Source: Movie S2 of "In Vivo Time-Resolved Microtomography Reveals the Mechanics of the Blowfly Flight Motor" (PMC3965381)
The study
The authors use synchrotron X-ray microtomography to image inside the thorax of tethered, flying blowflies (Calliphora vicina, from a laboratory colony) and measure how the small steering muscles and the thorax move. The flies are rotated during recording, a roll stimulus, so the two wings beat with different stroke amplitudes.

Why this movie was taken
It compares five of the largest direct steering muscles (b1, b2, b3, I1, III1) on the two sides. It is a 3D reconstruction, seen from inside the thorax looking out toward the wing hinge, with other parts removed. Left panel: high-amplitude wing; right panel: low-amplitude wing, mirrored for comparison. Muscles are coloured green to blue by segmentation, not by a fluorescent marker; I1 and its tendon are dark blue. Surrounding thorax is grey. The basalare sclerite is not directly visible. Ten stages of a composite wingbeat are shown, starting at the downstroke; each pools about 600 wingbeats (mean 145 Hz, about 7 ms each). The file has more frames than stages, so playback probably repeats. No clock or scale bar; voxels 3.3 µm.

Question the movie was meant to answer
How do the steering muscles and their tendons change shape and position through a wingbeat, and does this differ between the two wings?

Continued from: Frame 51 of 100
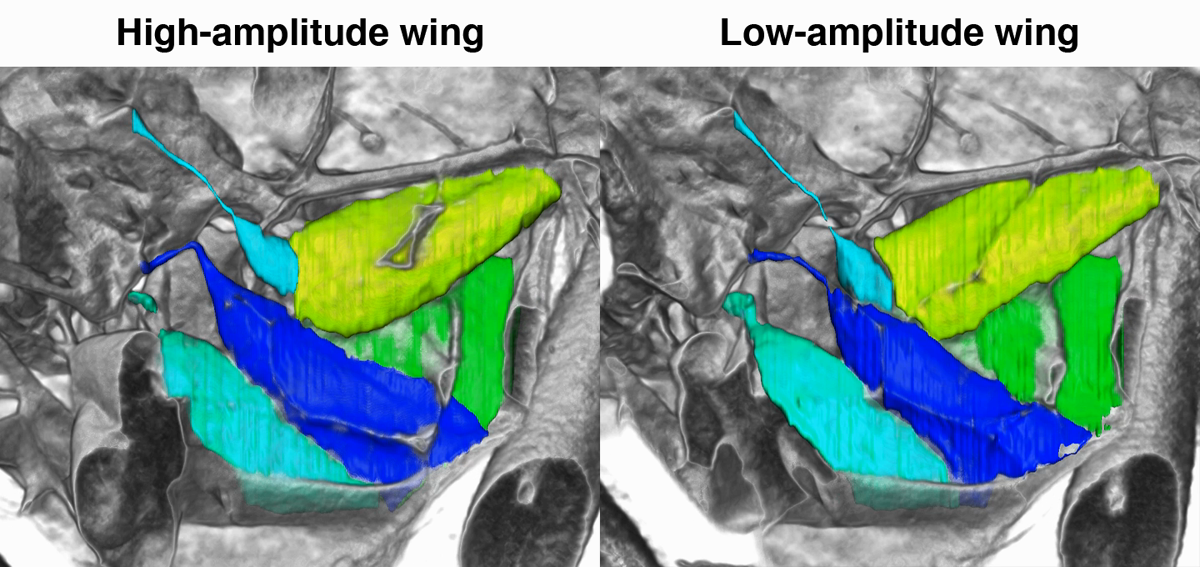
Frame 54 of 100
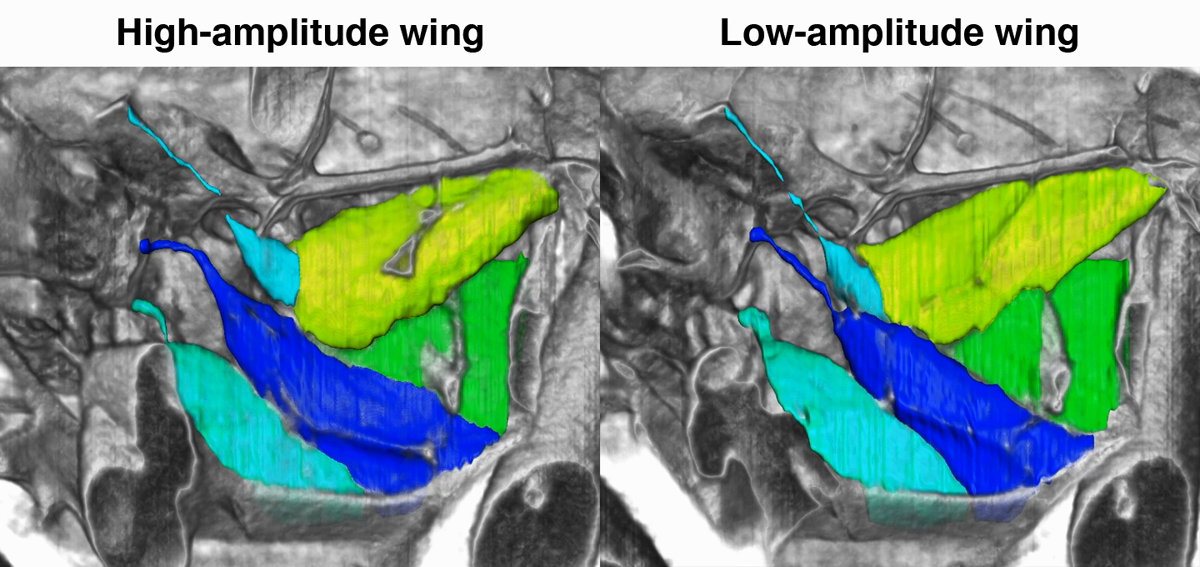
The hinge and thorax now pull the I1 tendon open from both ends, mirroring the closing seen just before. Over about 2 ms of the early downstroke, almost certainly in a sixth replay, the sclerite end rises, mostly in the last two stages, while the upper I1 belly and the belly below it shift away from the hinge. Thoracic deformation therefore probably helps remove the slack as well as create it.

The I1 tendon tip rises by a similar amount on both sides, yet the low-amplitude tendon ends almost straight and the high-amplitude one is still arched. In this interval and viewing angle, that weakens my caution that smaller sclerite travel explains the flatter low-amplitude tendon. A shorter starting slack fits better, perhaps because the low-amplitude I1 is more contracted, though resting geometry could differ and activation is not visible.

The low-amplitude basalar muscle again advances toward the hinge.

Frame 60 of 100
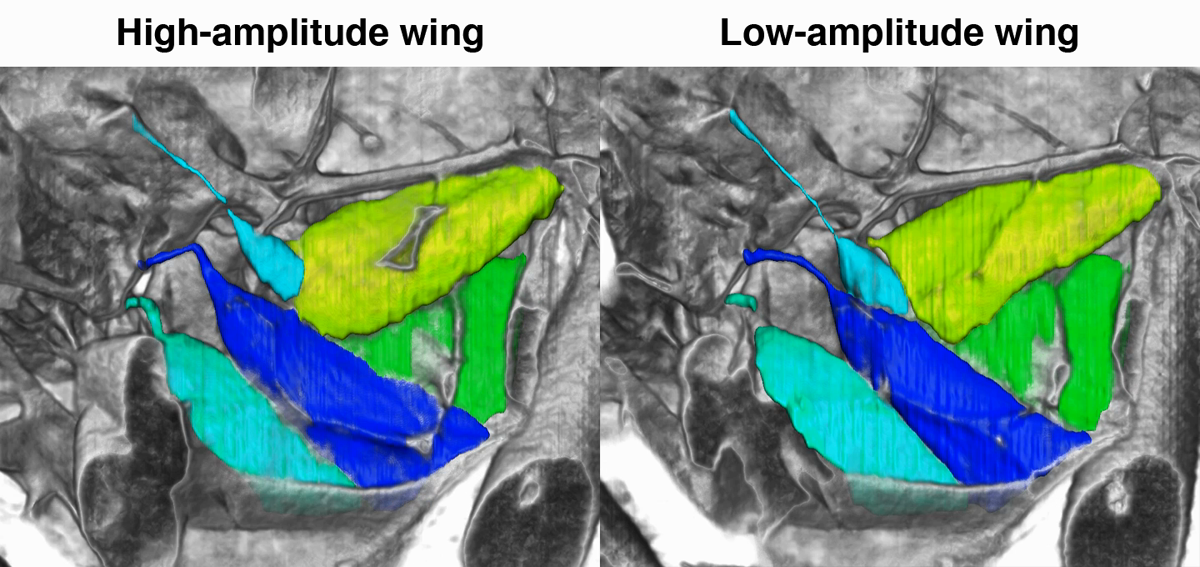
The hinge straightens the I1 tendons and then folds them again, nearly finishing the sixth replay, but the high-amplitude attachment does not retrace its path. The I1 tip rises abruptly in one stage, holds, then descends farther from the belly. When it passes its starting height again, the tendon is less arched than before, partly because the belly is still displaced away from the hinge. Tendon slack therefore depends on the timing between sclerite and thorax, not on tip height alone. Folding then takes about two stages, ending in a sharp elbow.

The I1 tips drop similar distances on both sides, yet the low-amplitude tendon again bends less, which favours less slack over smaller sclerite travel.

As the I1 tip drops, the tip of the probable III1 tendon shifts the opposite way, so the two converge. The III1 tip moves by about as much as its own belly, so the deforming thorax could carry both; separate sclerites, or opposite ends of a rotating one, could also contribute to this antiphase. The low-amplitude III1 gap is probably a tendon too thin to segment or hidden.

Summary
The power muscles, removed here, deform the blowfly thorax, while small steering muscles act through tendons to adjust how the hinge converts that motion into wing stroke. The most striking change is in I1. At the start of the downstroke its tendon is folded, more sharply on the high-amplitude side (frame 1). Over about 2 ms (roughly 0.7 ms per stage), the hinge end rises, slowly then faster, the I1 and probable III1 bellies shift away, and the tendon unfolds (frames 1–4). The low-amplitude tendon straightens about one stage earlier. Both are nearly straight around mid-beat, then mostly fold within about 1.4 ms, probably during the upstroke, regaining the starting shape after about 7 ms (frame 11). I1 can therefore pull effectively for only part of the beat, around the bottom of the stroke, where it is inferred to limit amplitude (PMC3965378). Its belly barely changes length. The probable b1 and b3 instead lengthen and shorten in opposition, with no buckling visible. The later cycles replay one ten-stage average and do not show steadiness between beats.

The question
The movie answers this well for shape and position. The I1 tendon folds and straightens on both sides, and the high-amplitude tendon keeps an elbow or arch (frames 1, 14, 60) when its counterpart is flatter and, by frame 14, almost straight. The I1 tips travel nearly equal distances, which favours less slack in the low-amplitude I1, possibly from contraction. The probable b1 differs between wings in timing and extent: the high-amplitude one is longest about one stage into the downstroke, while the low-amplitude one is stretched until about stage four and is shortest near stage nine (frames 31–34, 41–44), a lag of about two stages. This agrees with a reported quarter-beat lag and with b1 absorbing work on the low-amplitude side (PMC3965378). The slender-tendoned muscle is probably b3, long when b1 is short; III1 is probably the muscle below I1, whose tendon tip moves largely with its belly. Activation, force and energy absorption are not visible, muscle names other than I1 are inferred, and beat-to-beat variation is averaged away.

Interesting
1. The high-amplitude I1 tendon folds at a consistent crease near its belly (frames 1, 14, 60). It may be a stiff strap with a flexible zone that lets the hinge move without compressing the muscle. The crease is clear, the function moderately likely. Bending tests and electron microscopy along the tendon could check it.

2. The slender tendon above I1, probably of b3, stays nearly straight and its far end hardly moves, while the muscle's lower end is drawn away and returns (frame 14 is one stage with a segmentation gap). Muscle and tendon may thus follow the basalare by changing length, where I1 buckles. Confidence is high for straightness, moderate for the identity. Tracking both ends in 3D while silencing or stimulating the muscle would test whether the length change is passive.

3. The high-amplitude I1 tendon seems to follow different paths while opening and closing, because sclerite and thorax move out of step. Brief timing shifts might therefore change when I1 can pull. Confidence is low to moderate, from one averaged beat. 3D strain measurements with simultaneous electromyography, while varying stimulation phase, would test this.

